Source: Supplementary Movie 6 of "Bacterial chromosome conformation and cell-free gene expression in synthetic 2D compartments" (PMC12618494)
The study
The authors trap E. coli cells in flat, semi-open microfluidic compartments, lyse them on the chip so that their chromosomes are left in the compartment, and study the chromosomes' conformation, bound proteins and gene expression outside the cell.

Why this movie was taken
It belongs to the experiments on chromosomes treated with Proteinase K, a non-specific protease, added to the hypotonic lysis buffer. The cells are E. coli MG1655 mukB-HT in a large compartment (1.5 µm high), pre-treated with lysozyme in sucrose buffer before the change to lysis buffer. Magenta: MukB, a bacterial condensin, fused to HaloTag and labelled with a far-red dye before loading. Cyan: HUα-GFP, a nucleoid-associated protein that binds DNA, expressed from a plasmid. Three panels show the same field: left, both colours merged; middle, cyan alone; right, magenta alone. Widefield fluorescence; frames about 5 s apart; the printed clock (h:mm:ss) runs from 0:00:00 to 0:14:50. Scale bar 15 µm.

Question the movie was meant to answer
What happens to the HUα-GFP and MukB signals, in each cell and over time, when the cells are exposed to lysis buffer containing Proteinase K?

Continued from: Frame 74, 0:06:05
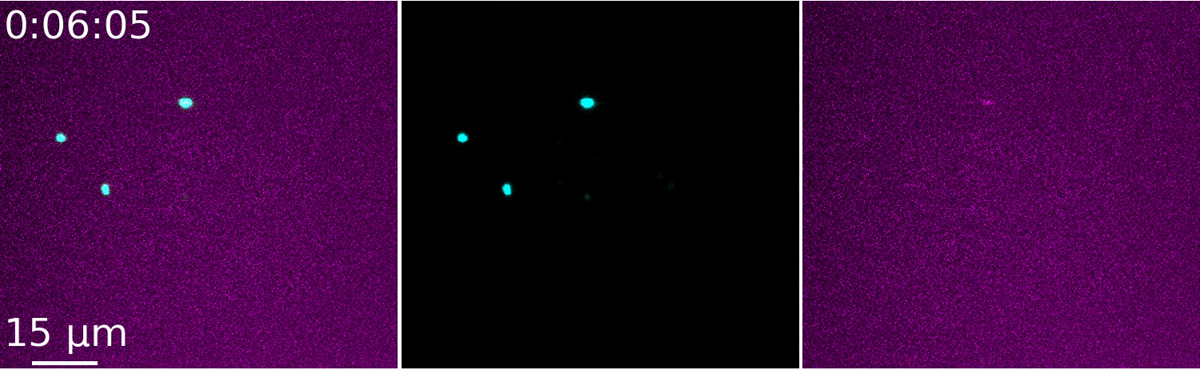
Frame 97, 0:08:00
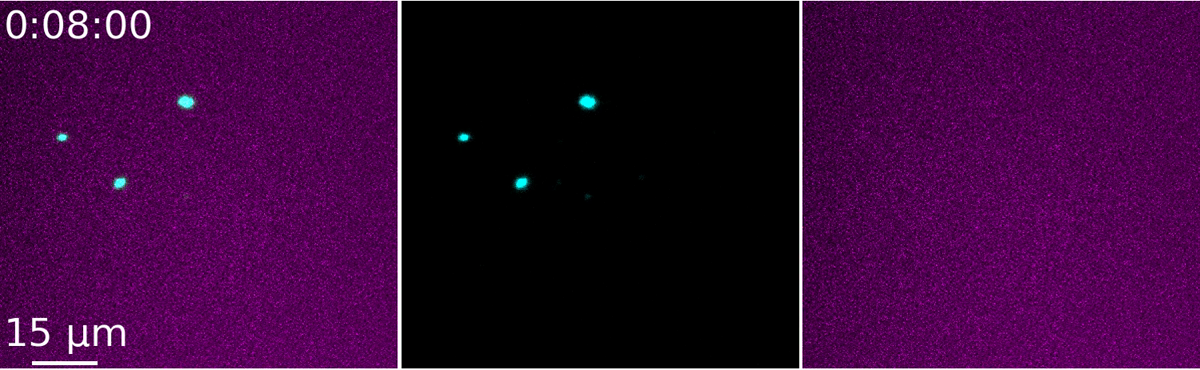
The three surviving cells stay closed for another two minutes, so the collapse has stalled at the few whose envelopes still withstand the hypotonic stress. HUα-GFP remains compact and saturated in all three, with no lysis cloud; saturation could still hide a modest loss. The lower cell pivots and drifts about 4 µm, so it is only loosely held. Its changing outline, and the left cell's, probably reflect tumbling and focus.

MukB is retained too. The streak in the upper cell stays visible to about 0:07:40, with only a modest decline when several frames are averaged, and the left cell carries a much fainter but steady signal. The streak becomes hard to see only in the last few frames, as the HU outline broadens, so focus explains its disappearance better than loss of protein. This contrasts with the single-step losses in bursting cells and argues that the envelopes still exclude Proteinase K.

Faint HU specks persist where cells lysed, perhaps in debris the protease cannot reach. Most are fixed, but one wanders about 4 µm without dispersing, as a loose membrane fragment or clump might.

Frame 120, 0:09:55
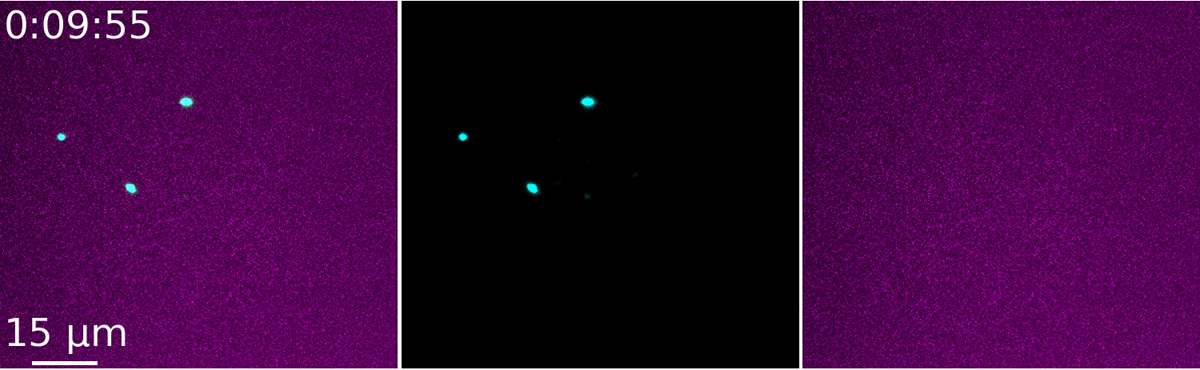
The three surviving cells remain closed, so no cell has lysed for nearly four minutes, although buffer containing Proteinase K probably surrounds them. Each ends the interval compact and saturated with HUα-GFP. This fits a resistant minority, perhaps with less wall damage from lysozyme, whose membranes withstand the osmotic load and keep the protease out. Display saturation could still hide slow HU loss.

The apparent failures are defocus: at 0:08:40 the left cell becomes a dim disc and the lower one a ring, and at 0:09:35 the upper cell becomes a halo, but all recover, which a ruptured cell would not do. The lower cell keeps pivoting and drifting, still loosely held.

MukB confirms this. The upper cell's streak is lost while its HU is blurred, then returns from 0:08:50, as the HU outline sharpens, to about its level at 0:07:40. A protein that had been digested or bleached would not come back, so labelled MukB has stayed inside throughout. The faint HU specks also persist, most in fixed positions and one jittering by a few micrometres, consistent with protected debris.

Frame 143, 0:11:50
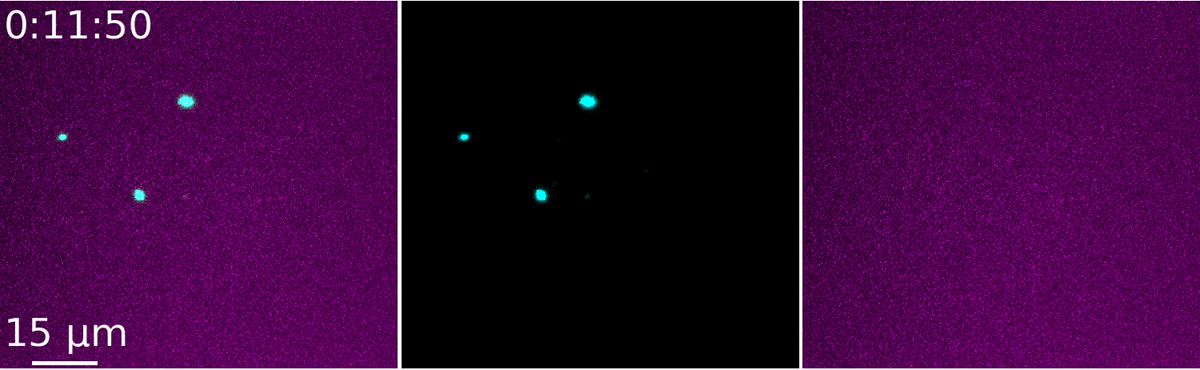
The three surviving cells still hold their contents, so the population stays split between lysed cells stripped of nearly all HUα-GFP and a closed minority. HU saturates all three throughout. The lower cell keeps pivoting and drifts about 2.5 µm, without shedding a cloud, so it is loosely held but apparently sealed. The upper cell widens at 0:10:15 and again by 0:11:50, but the first widening reversed, so the second is more likely focus than the start of bursting.

MukB is the informative signal here. The streak in the upper cell is faint in single frames but present through most of the interval, strongest from about 0:10:35 when its HU outline is narrow and weaker when that outline broadens. Averaged over several frames it is close to its level at about 0:07:10, and the left cell keeps a weaker signal. Retaining both a scarce and an abundant DNA-binding protein after more than ten minutes suggests that the envelopes still exclude Proteinase K, and that bleaching is slow.

The faint HU specks mostly persist, probably as trapped or protected debris, and the mobile one keeps jittering without dispersing.

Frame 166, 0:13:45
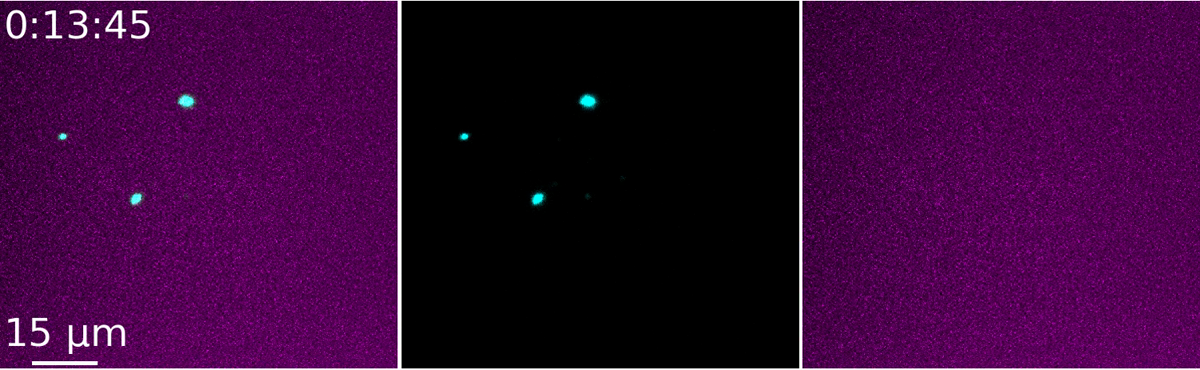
The three surviving cells remain closed, so nothing has lysed for nearly eight minutes. HUα-GFP still saturates all three and no cloud leaves any of them. The lower cell only pivots and shifts by about 1 µm. The upper cell's broad outline at 0:11:50 narrows by 0:12:30 before widening again, confirming that it was focus rather than the start of bursting.

MukB is barely detectable in single frames, but averaged over several it persists in the upper cell at more than half of its level at 0:06:05, with a weaker signal in the left cell and a faint one in the lower cell. Labelled MukB thus survives where the envelope is unbroken, as expected if Proteinase K cannot enter; slow bleaching and focus explain its weakness.

One faint HU speck right of the lower cell wanders about 5 µm toward it while others stay put. It has now drifted for many minutes without dispersing, so its HU is probably held in a membrane fragment or small clump, perhaps shielded from the protease.

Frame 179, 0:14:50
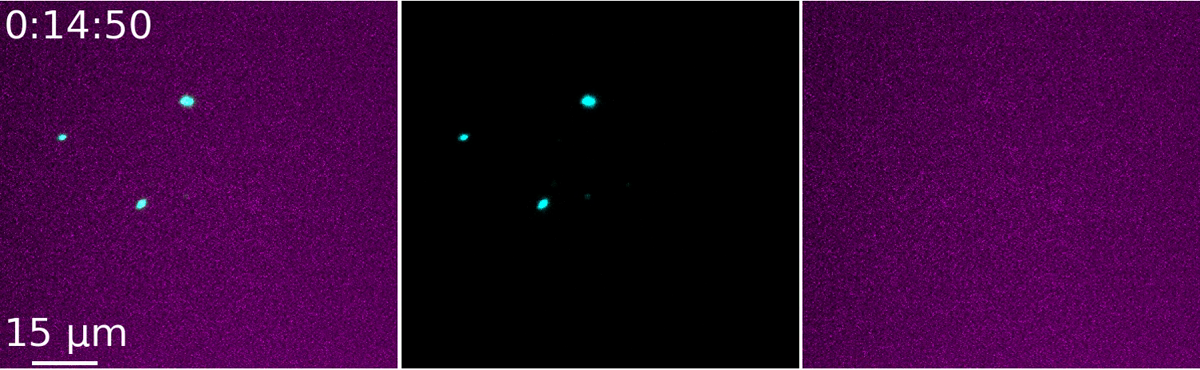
The three surviving cells are still closed at the end of the recording, with no lysis for about nine minutes. HUα-GFP saturates all three without a cloud. The lower cell pivots and drifts about 2 µm, still loosely held, and the upper cell's narrowing at 0:14:05 reverses by 0:14:30, so it is focus or tumbling rather than shrinkage. When frames are averaged, MukB is still present in the upper cell and weakly in the other two, so these cells keep both proteins. The mobile HU speck jitters within a couple of micrometres, as a loose membrane fragment or clump might.

Overall, each cell's fate has followed its envelope: opened cells lost MukB within seconds, then nearly all HU within tens of seconds, while closed cells kept both. That fits Proteinase K stripping exposed chromosomes. For MukB the case is stronger, because in this paper's protease-free recording of another cell (Supplementary Movie 2) MukB foci remain on the released chromosome for at least eight minutes. Unbinding and washout may still contribute to HU's loss, the tags may leave as fragments, and the DNA itself is unseen.

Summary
Each E. coli cell's envelope separates its nucleoid from Proteinase K. Lysozyme weakens the wall, hypotonic buffer draws in water, and rupture exposes the chromosome's proteins. The synchronous widenings (0:00:10–0:00:30, 0:01:40–0:01:45 and later) were focus changes, not swelling. On chromosomes already released at the start, MukB patches faded at 0:00:50–0:01:05 and the HUα-GFP haze between 0:01:05 and 0:01:35, while cells kept both, so the protease probably arrived at about 0:00:45.

Cells then burst one by one from 0:02:20, most between 0:03:10 and 0:05:10. Typically the MukB focus vanished within one 5 s step as HUα-GFP enlarged into a lobed, grainy body, probably the loosened nucleoid with HU still attached, which then faded over tens of seconds. Intact neighbours stayed saturated, so envelope failure appears to set each cell's timing. After a last loss at 0:05:45–0:06:05, three cells remained closed to 0:14:50, keeping HU and some MukB. The lysed cells' DNA is unlabelled and may remain, unseen.

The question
Both signals are lost cell by cell as envelopes open, not across the population at once. MukB vanishes first, usually within 5 s, while HUα-GFP is still saturated (0:02:20, 0:02:35, 0:03:15, 0:03:50, 0:04:05); HU then becomes a patchy cloud and fades almost completely within tens of seconds. By 0:06:05 only three cells stay bright. They keep HU to the end and, when frames are averaged, MukB too, so bleaching cannot explain the losses elsewhere. The movie has no protease-free control of its own. In the paper's Supplementary Movie 2, without protease, MukB foci persist on a released chromosome for at least eight minutes, and in Supplementary Movie 1 HUα-GFP stays on a chromosome in lysis buffer for about two minutes. Digestion by Proteinase K is therefore the likeliest cause, more securely for MukB than for HU, where unbinding and washout may contribute.

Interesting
First, MukB leaves before HU. The unsaturated haze on released chromosomes shows it by about 20 s, so the order is not just a display effect; in bursting cells, a slight delay between the colours' exposures may exaggerate it. MukB may need fewer cuts to be freed, or HU's abundance may prolong its signal. I am confident of the order, not the cause. Unsaturated imaging at several protease doses, with a DNA stain, would test it.

Second, HU loss seems faster in later bursts: its half-time is about 13–18 s in remnants of the cells that opened at 0:02:20 and 0:02:35, but roughly 3–10 s in those that opened at 0:03:35–0:04:35. Rising protease concentration as the buffer exchanges is a guess; cell size and crowding also differ. One cell (0:05:15–0:06:05) instead lost MukB, then HU, within a compact outline, perhaps through a small breach. A flow tracer and a membrane label would help.

Third, three cells outlast the rest by about nine minutes with both proteins retained. They may have less wall damage or better osmotic adaptation. Their persistence is clear, the cause a guess. A membrane-impermeant DNA dye and a later second lysozyme dose would help distinguish these.

